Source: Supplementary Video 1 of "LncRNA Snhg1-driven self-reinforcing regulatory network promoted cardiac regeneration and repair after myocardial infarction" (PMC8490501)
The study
The authors raise or lower the level of Snhg1 in mouse cardiomyocytes, in culture and in the heart, and test what this does to the cell cycle, to cell division and to the heart after myocardial infarction.

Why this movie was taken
Stains for proliferation markers in fixed cells cannot show whether a cardiomyocyte really completes division, so living cells were followed by time-lapse fluorescence microscopy. The cells are primary ventricular cardiomyocytes from 7-day-old (P7) mice, transduced with an adenovirus that overexpresses Snhg1 (Adv-Snhg1). One channel is shown, in red. The main text says the red is TMRE, a fluorescent dye that labels mitochondria; the figure legend says the cells come from MYH6-mCherry mice, in which cardiomyocytes are marked red, so the exact source of the signal is not fully certain. Single panel, no control alongside. No clock or scale bar is visible in the frames seen; frame interval and total duration are not given in the text available.

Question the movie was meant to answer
What happens over time to the shape and number of P7 cardiomyocytes overexpressing Snhg1, and do they divide, become binucleate or do neither?

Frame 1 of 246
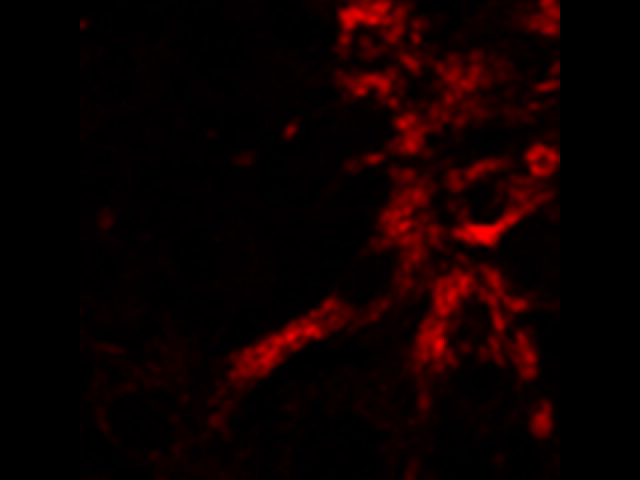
These are heart muscle cells taken at an age when the ventricle is giving up growth by division. In mice, many cardiomyocytes around the first postnatal week make a last round of DNA and split the nucleus without splitting the cell; in one study over half were binucleate by day 5 (PMC13231826). To divide fully, a cardiomyocyte must loosen its sarcomeres, usually become more compact, separate its chromosomes and close a contractile ring between the daughters. The experiment asks whether extra Snhg1, delivered by adenovirus, carries P7 cells through that last step.

At the start, the cells are spread and attached, with none rounded or furrowed. One cardiomyocyte sends a long arm out from a crowded, branching group. The arm and a broader mass at the group's edge lie on either side of a smooth dark oval, with a lower strand and a very faint outer rim joining them, so they are probably one cell wrapped around its nucleus. Its signal is grainy and roughly aligned with the arm, as expected of mitochondria packed between myofibrils; this fits TMRE, which accumulates in polarized mitochondria, better than diffuse mCherry, though it does not settle the source. Much fainter, flat cells with large round voids lie beneath the arm and nearby; they may be non-muscle cells or weakly labelled cardiomyocytes. Within the group, borders overlap too much to count cells, and without a nuclear marker binucleation can only be guessed from such voids. The long-arm cell is the easiest to follow.

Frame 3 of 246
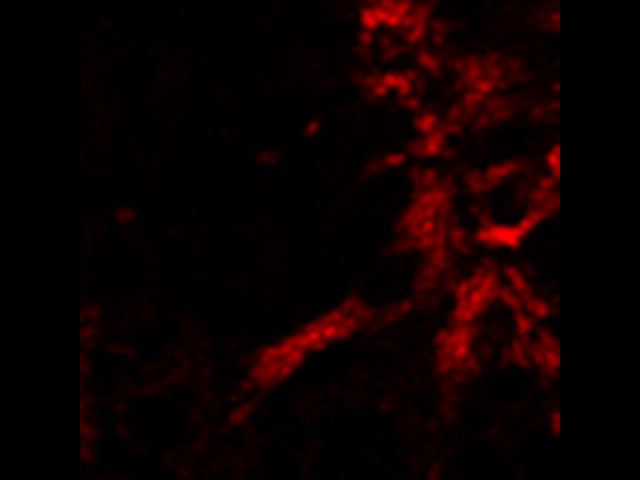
The cardiomyocytes have not visibly begun to divide. The long-arm cell stays stretched and attached around its dark oval, and neither it nor the clearly visible group members round up or furrow. All cells keep their spacing while shifting together in one step, so this is field drift rather than migration; cells gained or lost at the borders do not count as a change in number.

The arm also keeps its grainy, lengthwise signal. If this is TMRE, its mitochondria remain polarized and lie along the cell, probably still held between intact myofibrils. Small differences in the grains could be mitochondrial movement, contraction or focus. A cardiomyocyte entering mitosis would be expected to dismantle much of that order, so the cell is probably still in interphase, though without a nuclear marker DNA replication could be under way unseen.

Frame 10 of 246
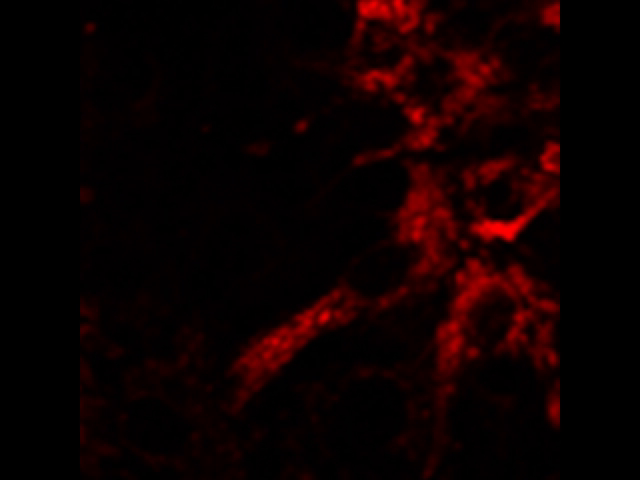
The cardiomyocytes still show no rounding or furrowing, and the dark oval in the long-arm cell is easier to recognise as a nucleus. Its faint outer rim, present from the start, brightens and traces a smooth edge from the base of the arm to the mass at the group's edge. Mitochondria are excluded from the nucleus, so a thin, mitochondrion-poor layer of cytoplasm around it would look like this. Similar ovals lie inside an arch of signal in the group and in some of the faint, flat cells, including the one beneath the arm. A gap crossed by thin processes remains possible, but a gap would not be expected to hold such a smooth outline as the field shifts; a small focus change could account for the sharper rim.

The elongated part is thus probably one arm of a larger cell. Such voids may reveal nuclei indirectly, though not DNA replication. The persistent oval and lengthwise grains fit interphase.

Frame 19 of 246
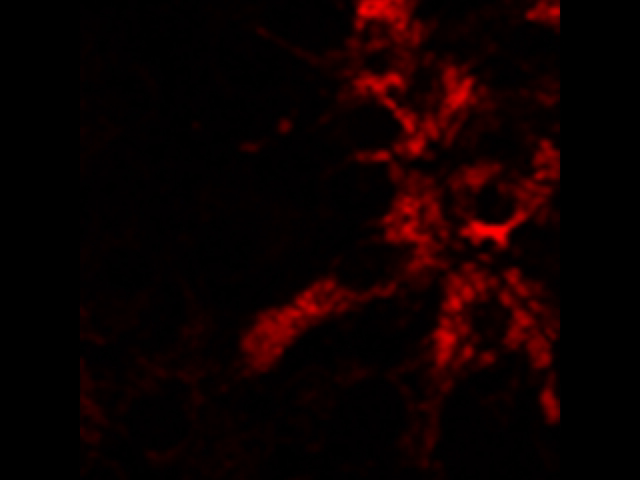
The long-arm cardiomyocyte is pulling in the free end of its arm. The tapered tip withdraws first, then the remaining arm becomes shorter, broader and blunt. The tip moves inward against the field drift and does not re-extend in this interval, so drift or a single beat is unlikely to explain it. Probably the end has lost adhesions and actomyosin tension is drawing the cytoplasm back, packing mitochondria closer together. Spreading cells do this routinely, and the change is confined to one end, so this is not yet mitotic rounding. Its lengthwise grain is harder to see near the blunt end, but that could be crowding rather than sarcomere disassembly.

The rim around the presumed nucleus dims midway but never opens, and the oval keeps its place and size, so a focal shift is more likely than any change in the nucleus. No cell shows a furrow or has separated into daughters.

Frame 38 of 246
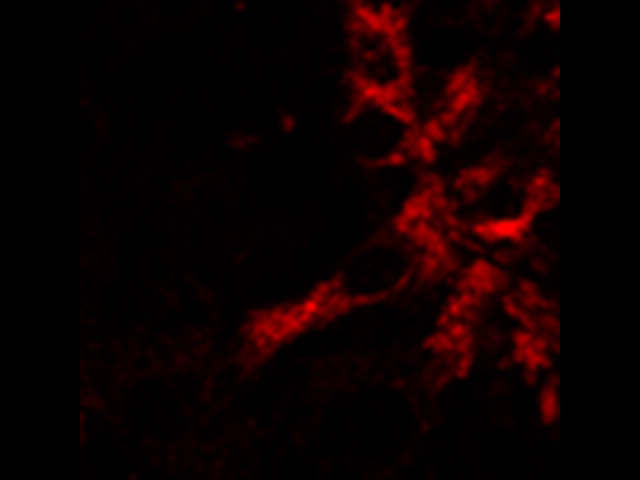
The cardiomyocytes are still remodelling their edges while staying in interphase, as far as this signal can show. The rim around the oval beside the long arm brightens severalfold above the background, continuous with the arm and the neighbouring mass, which strengthens the case for a nucleus wrapped in thin cytoplasm, though it is not proven. The topmost cell in the group also shows a ring of grainy signal around a dark centre, as expected of mitochondria clustered around an intact nucleus; a small spot inside it may be a mitochondrion above or below the nucleus or weak nucleolar staining.

The arm has not continued toward rounding: it stays long and grainy, and a faint tail intermittently reappears at its blunt end. Meanwhile, a long process below the group fades to a faint thread and its base shortens, probably through retraction, though thinning out of focus could contribute. The two arms there now enclose a more open gap, but that gap existed before, so it is not evidence of cytokinesis.

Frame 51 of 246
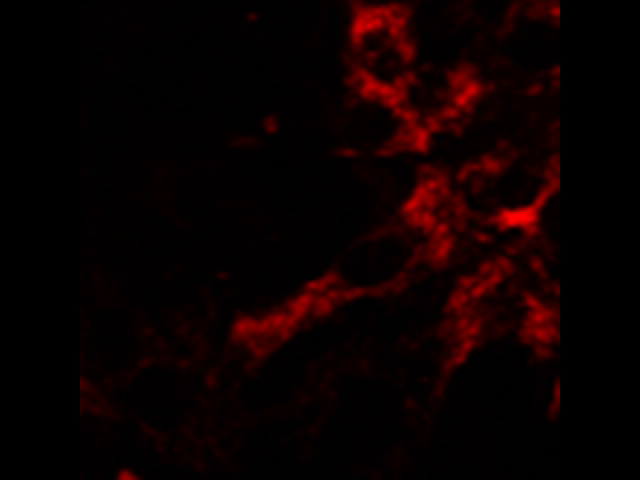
The cardiomyocytes are still exchanging protrusions without moving toward division. The arm beside the presumed nucleus becomes slimmer while keeping its length, opposite to the rounding expected in mitosis. The enclosed oval persists, with its rim now more continuous. A nuclear envelope breaking down would probably let mitochondria into that space, so if it is a nucleus, it is probably still intact. The topmost cell likewise keeps its grainy ring around a dark centre.

Below the group, the left-hand arm changes from a broad, ragged end to a narrow taper with a faint tail, so the loss I called probable retraction was not lasting; the process has either re-extended or come back into focus. At the arch above, one short spur disappears while a thin strand reaches outward from the opposite side. Such uneven gains and losses suggest local adhesion and actin turnover, though focus may contribute. Fragmentation within the crowded centre shows no clear furrow and cannot be counted as new cells.

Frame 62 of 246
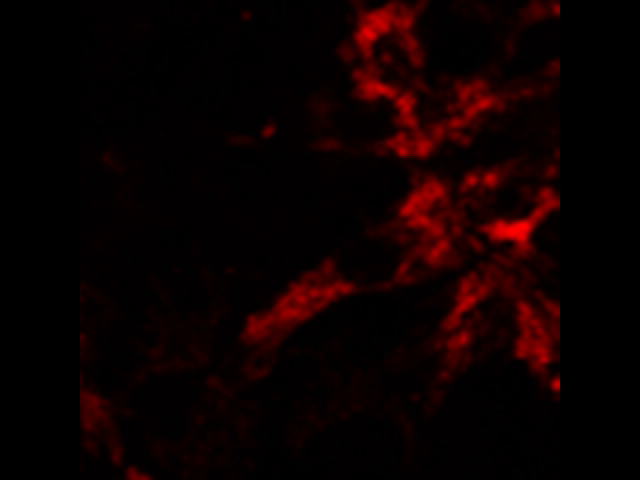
The long-arm cardiomyocyte stays in interphase while the layer of mitochondria over the outer side of its nucleus becomes harder to see. The rim around the oval is clear through most of the interval, then loses about half its brightness between one new image and the next, without opening. So sudden a change across a whole edge fits a focal step better than cytoplasm draining away. The arm itself becomes shorter and more compact, with a faint tail at its free end, so mitochondria may be drawing back into it as tension pulls the cytoplasm in. None of this should be read as cytokinesis: no rounding or furrow is present.

At the open side of the arch, a faint patch appears beside the void. It is as dim as the flat, weakly labelled cells, so it is probably the edge of such a cell emerging beside or beneath the cardiomyocyte rather than cardiomyocyte cytoplasm closing around a nucleus. The topmost cell keeps its mitochondrial ring, consistent with interphase. The curved strip beside the brightest cell gathers into two clumps, probably regrouped mitochondria rather than daughter cells.

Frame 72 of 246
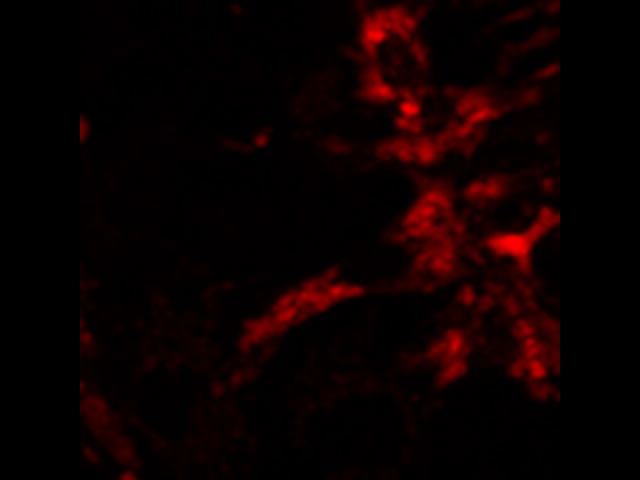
The cardiomyocyte cytoplasm below the group is reorganising, probably by its mitochondria regrouping rather than by the cell dividing. The left-hand arm there begins as one continuous streak. Its middle thins, its trailing end disappears, and its mitochondria end up in a compact clump separated from the group by scattered grains. The right-hand arm and the crowded centre also change, from streaks to shorter, rounder grains. Mitochondria released from rows between myofibrils could look like this, as could fission under mitotic or light stress, or a shift in focal plane. No rounding or furrow precedes the separation, so the clump is not evidence of a daughter cell.

The long arm becomes slimmer and regains a faint tail, opposite to mitotic rounding, while the oval beside it keeps a dim, closed rim. The faint patch at the open side of the arch widens away from the group, as a weakly labelled cell spreading into free space would. The two clumps beside the brightest cell merge back into one strip, supporting regrouped mitochondria there. The topmost cell keeps its ring around a dark centre, consistent with interphase.

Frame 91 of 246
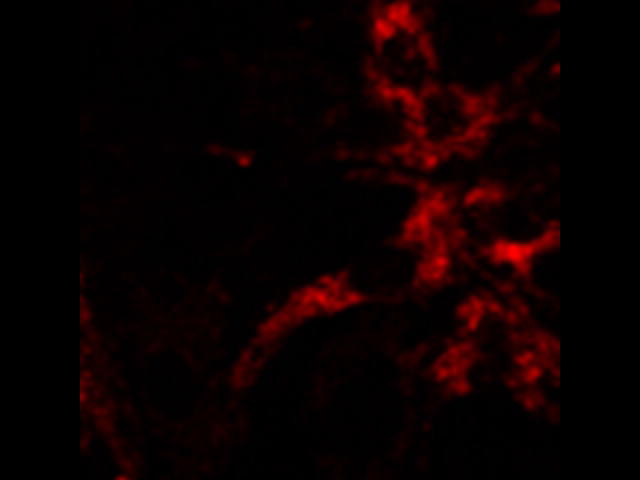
The cardiomyocytes are redistributing mitochondria along their arms rather than dividing. Below the group, the compact clump reconnects through a continuous grainy streak, then the link thins again, so the earlier separation was temporary and did not produce a daughter cell. The long arm's free end fills with grains and becomes a smooth curve, probably as mitochondria move into the tail or it settles into focus; this lengthening again argues against mitotic rounding.

Beside the process at the base of the arch, a second thin process gradually appears from the upper end of the long-arm cell, probably through protrusion into open space. The arch now more nearly encloses a dark void next to the topmost cell's ring. Two nuclei in one cell are possible, but the unclear border prevents calling it binucleate. The faint cell beside the arch spreads outward as a thin, grainy sheet, which fits a motile, weakly labelled cell, perhaps a non-muscle cell, crawling off the group. A small, round, lobed body enters from the field edge and leaves again; it is probably a loose dead cell or fragment, and no followed cell produced it.

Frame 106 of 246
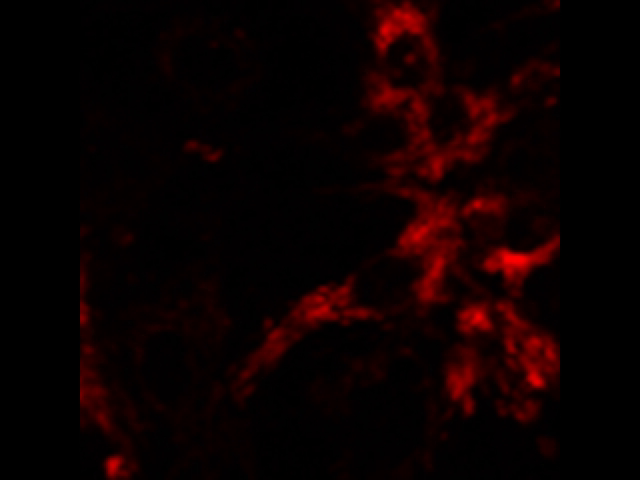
The cardiomyocytes are still shuttling mitochondria along their arms, with no rounding or furrowing. In the right-hand arm below the group, separate grains become lengthwise rows through the middle of the interval, then look granular again. This reversibility makes lasting sarcomere disassembly a weaker explanation for the earlier loss of rows; moving mitochondria or a changing focal plane fits better. Beside it, the left-hand clump again joins and then separates from the group without forming a daughter cell.

The long arm straightens, and its inner end now forks around the presumed nucleus, while the rim along the outer side brightens, again favouring thin cytoplasm around an intact nucleus. The topmost cell keeps its ring, with a small spot still within its dark centre, so no envelope breakdown is implied. Of the paired processes at the arch base, the upper shortens and fades, so that protrusion was not stable.

The faint cell that spread from the arch now lets go of the group and gathers into a ring around one large dark void well away from it. Crawling this freely, it is probably not a mature cardiomyocyte.

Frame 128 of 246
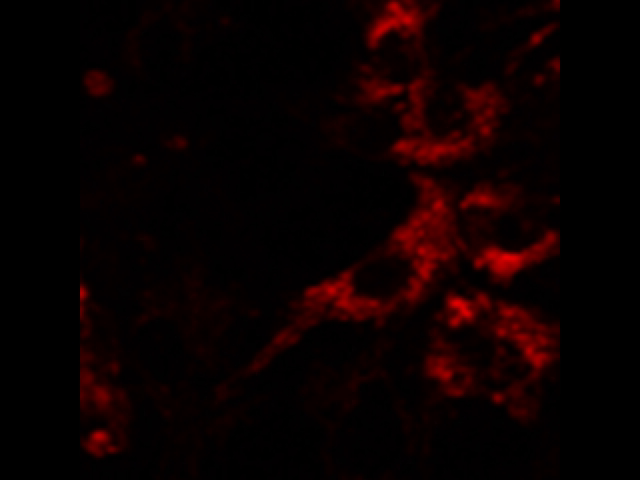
The long-arm cardiomyocyte is gathering mitochondria around its presumed nucleus. The strand beneath the dark oval fills with grains step by step until it is as solid as the arm's base, and the thin upper rim brightens, leaving a grainy, closed surround. Meanwhile the outer arm becomes narrower and sparser, so mitochondria probably move inward along microtubules, although a better focal plane could add to the effect. The void looks smaller and rounder but sharply bounded, favouring an intact nuclear envelope; the cell could still be in interphase or approaching mitosis.

Below the group, the clump and right-hand arm become sides of a grainy surround with a dark interior. My treatment of them as two separate arms was probably wrong; they may belong to one cell, but its number of nuclei is unreadable. The thin process at the upper end of the long-arm cell withdraws or fades, leaving a clear gap from the arch. Beneath the long arm, a faint, flat cell shows a large dark void with a thin margin. The topmost cell's ring becomes patchy on one side, which could be focus or mitochondrial movement. No cardiomyocyte rounds or furrows.

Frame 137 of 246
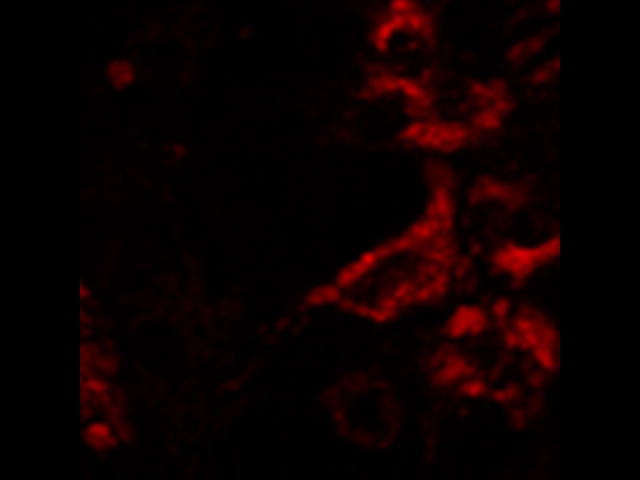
Two neighbouring cells appear to enter mitosis together. The long-arm cardiomyocyte draws its contents into the cell body: the outer arm narrows, then within a few frames becomes a beaded thread, as when cytoplasm withdraws and leaves a thin, still-attached process. Over the same period the smooth dark oval, sharp until now, shrinks to an irregular slit and fills with grains, while brighter signal lines the edges of the body. Loss of adhesion, a more compact body and mitochondria entering the former nuclear space are what envelope breakdown would give. It is not proof, because the cell remains angular and attached, and focus moving above the nucleus would also bring mitochondria across the void.

Below it, the faint, flat cell pulls in its broad outline between one new image and the next and becomes a compact, nearly circular ring of mitochondria around a dark centre. This is the rounding expected of a dividing cell with its chromosomes gathered in the middle. It is about a quarter as bright as the cardiomyocyte and spread thinly before, so it is probably a non-muscle cell, though weak labelling of a cardiomyocyte is not excluded.

The topmost cell's ring closes more fully around its dark centre. No furrow or new cell appears.

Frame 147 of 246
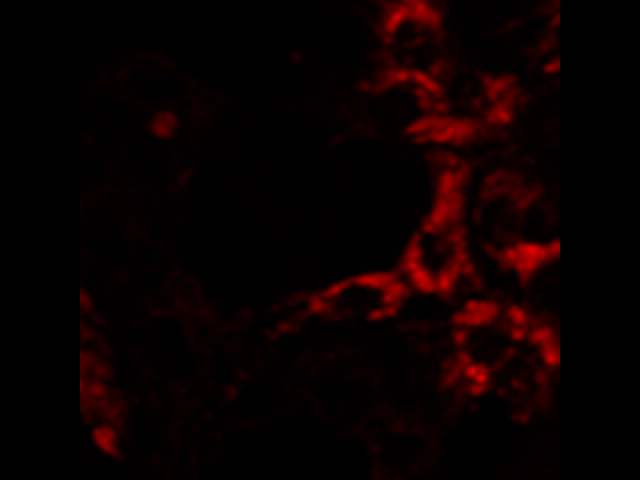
The long-arm cardiomyocyte has probably separated its chromosomes and begun to split its cytoplasm. Between one new image and the next, the grain-filled nuclear space gives way to two small dark voids, one toward the outer arm and one near the neck. Both then open more slowly into clearer ovals edged by mitochondria, as expected of daughter nuclei reforming and swelling. Between them, a cleft deepens from the lower side, leaving a narrow grainy bridge near the upper edge; a contractile ring pulling in unevenly would do this. This strengthens the envelope-breakdown reading, and my reliance on full rounding as a requirement now looks too strict, since the cell stayed flat and attached. Two existing nuclei coming into focus remain possible, but only one oval had been visible, and the cleft would be left unexplained. With the bridge intact, the furrow could still regress and leave one binucleate cell.

The faint cell below completes the same step more plainly. Its ring stretches to nearly twice as long as wide with a hollow at each end, then pinches into two bodies of about equal size, which begin to flatten and spread apart. It shows what an ordinary division looks like at this spacing of images.

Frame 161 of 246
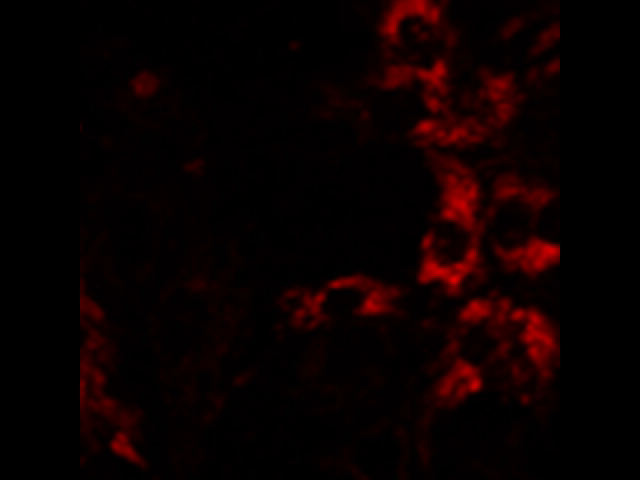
The dividing cardiomyocyte has probably completed the visible part of cytokinesis, leaving two bodies that each surround one presumed nucleus. The remaining bridge thins first, then its mitochondrial signal is lost within about five frames. It does not rejoin through the rest of the interval, unlike earlier links that broke and reformed. The facing ends draw back to either side of the gap, as expected when a furrow closes and the daughters settle apart. The inner void broadens into a rounder oval, consistent with a daughter nucleus swelling as its chromatin loosens. The outer, smaller body pulls in its ragged tail while a thin rim of mitochondria arches over its void.

This makes furrow regression into one binucleate cell less likely, but a thin midbody bridge without mitochondria could still join them, so abscission is unproven. Two neighbouring cells pulling apart is a poorer explanation, since a single oval served both halves before the split. Below them, the two faint daughters flatten and spread, each around a large round void, as reformed nuclei would look. The topmost cell keeps its ring, despite grains over its dark centre, and no other cardiomyocyte clearly divides.

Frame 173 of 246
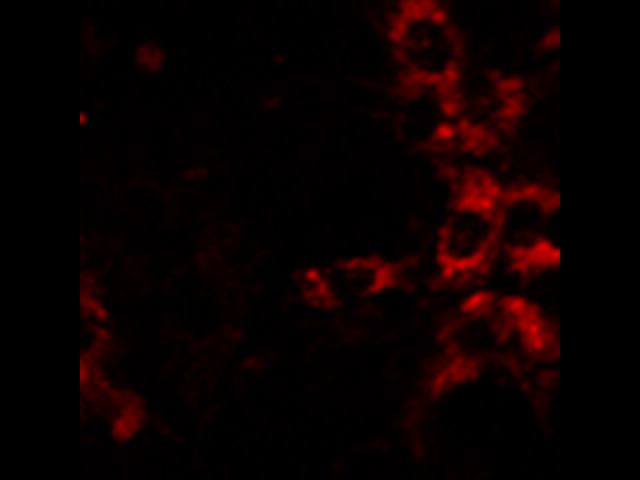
The two presumed daughter cardiomyocytes remain separate while the inner one settles into an interphase-like layout. Its angular lower edge and bright spur are drawn in over several frames, and its mitochondria line up as a smooth, beaded ring around a larger, longer oval. This fits a reformed nucleus still expanding and organelles returning around it along microtubules, with the few grains inside probably lying above or below it.

The outer daughter instead becomes sparser. The mitochondrial arch over its void thins and breaks, leaving a small grainy cluster at the far end and a spindly part nearer its sister. Thinner cytoplasm or a focal shift could cause this, so it is not a second division, and the claim of an intact nucleus there is weaker.

Fine prongs point from the outer daughter across the gap but form no clear bridge. They could be respreading edges or remnants of the link, so furrow regression looks less likely while abscission remains unproven. The topmost cell keeps its ring, and no other cardiomyocyte furrows.

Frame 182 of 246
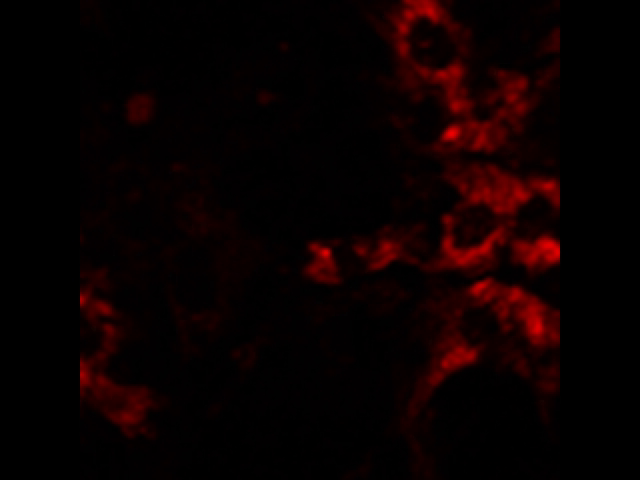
The two presumed daughter cardiomyocytes are linked again by a thin strand. A fine tail from the inner daughter's base grows toward its sister midway through the interval, meets the outer daughter's lower edge, and is still there at the end, so my statement that the gap does not rejoin held only until now. The daughters may be respreading and touching, or mitochondria may have entered a midbody bridge that was never cut. Furrow regression would be expected to widen the link and bring the nuclei together; so far it stays narrow and the bodies stay apart, but a binucleate outcome is open again.

The outer daughter's mitochondria break from an arch into two clumps, leaving its void without a clear rim and its nucleus still less certain. The inner daughter keeps a ringed oval, now squatter, consistent with an intact nucleus.

Below them, the left-hand process lengthens into a continuous curved streak, probably by respreading. The topmost cell keeps its ring, and no other cardiomyocyte furrows.

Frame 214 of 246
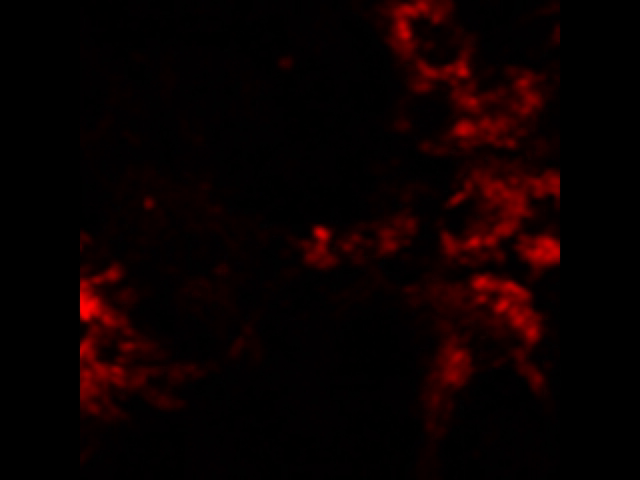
The two presumed daughter cardiomyocytes lose their thin link early in the interval and stay apart, so the strand was not the start of furrow regression. It was probably a brief contact, or a mitochondrion-bearing process that withdrew. The gap then persists, which favours two cells over one binucleate cell, though a midbody bridge without mitochondria could still escape detection.

The inner daughter's oval first stretches obliquely while ringed. By the end grains cover most of it and its rim opens toward the gap. Mitochondria lying over the nucleus or a focal shift fit this better than another mitosis, because the body neither contracts nor furrows, and the topmost cell's ring also opens on one side. The outer daughter remains sparse clumps, so its nucleus is still uncertain.

Below them, the left-hand mass separates from the band above and another process lengthens on the opposite side. At the far field edge, a cardiomyocyte fans out long mitochondrial rows that later become patchier, probably spreading along its cytoskeleton; neither change shows division.

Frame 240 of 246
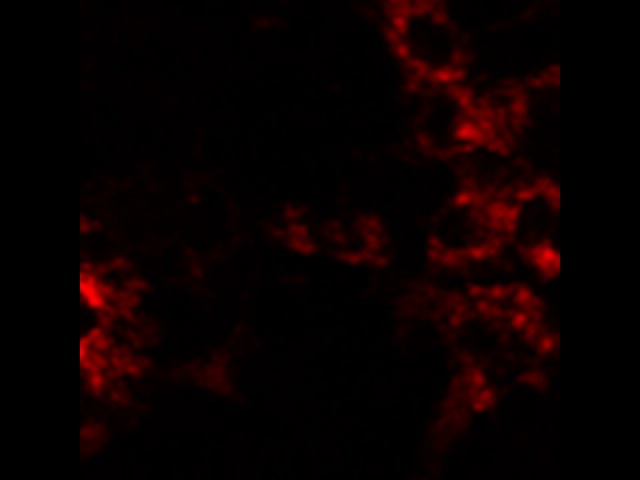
The two presumed daughter cardiomyocytes move further apart and look more like separate interphase cells. The gap, steady before, grows by half or more within the first few frames and widens a little further by the end, which disfavours furrow regression into one binucleate cell. In the outer daughter the two clumps join into a ring of mitochondria around a round void, with a few grains at its centre, for several successive images; the ring then opens along its upper side while its lower edge mostly holds. The clumps were therefore probably mitochondria of one cell on either side of a nucleus, so a bare cytoplasmic fragment is now less likely. The inner daughter regains a clearer dark oval, supporting my earlier reading that overlying grains or focus had hidden an intact nucleus.

Voids also open gradually in the arch cell, where a thin rim closes, and in the cell below, where grains fill the break I described and surround one dark centre. That break was therefore not a division. Because several voids sharpen together, a shared focal shift probably contributes. Another void beside the brightest cell cannot be assigned to either neighbour.

The field-edge cardiomyocyte draws in its long rows but keeps one thin process, which meets a small faint streak that was already there and broadens into a fan-shaped end, probably a spreading foot rather than a new cell.

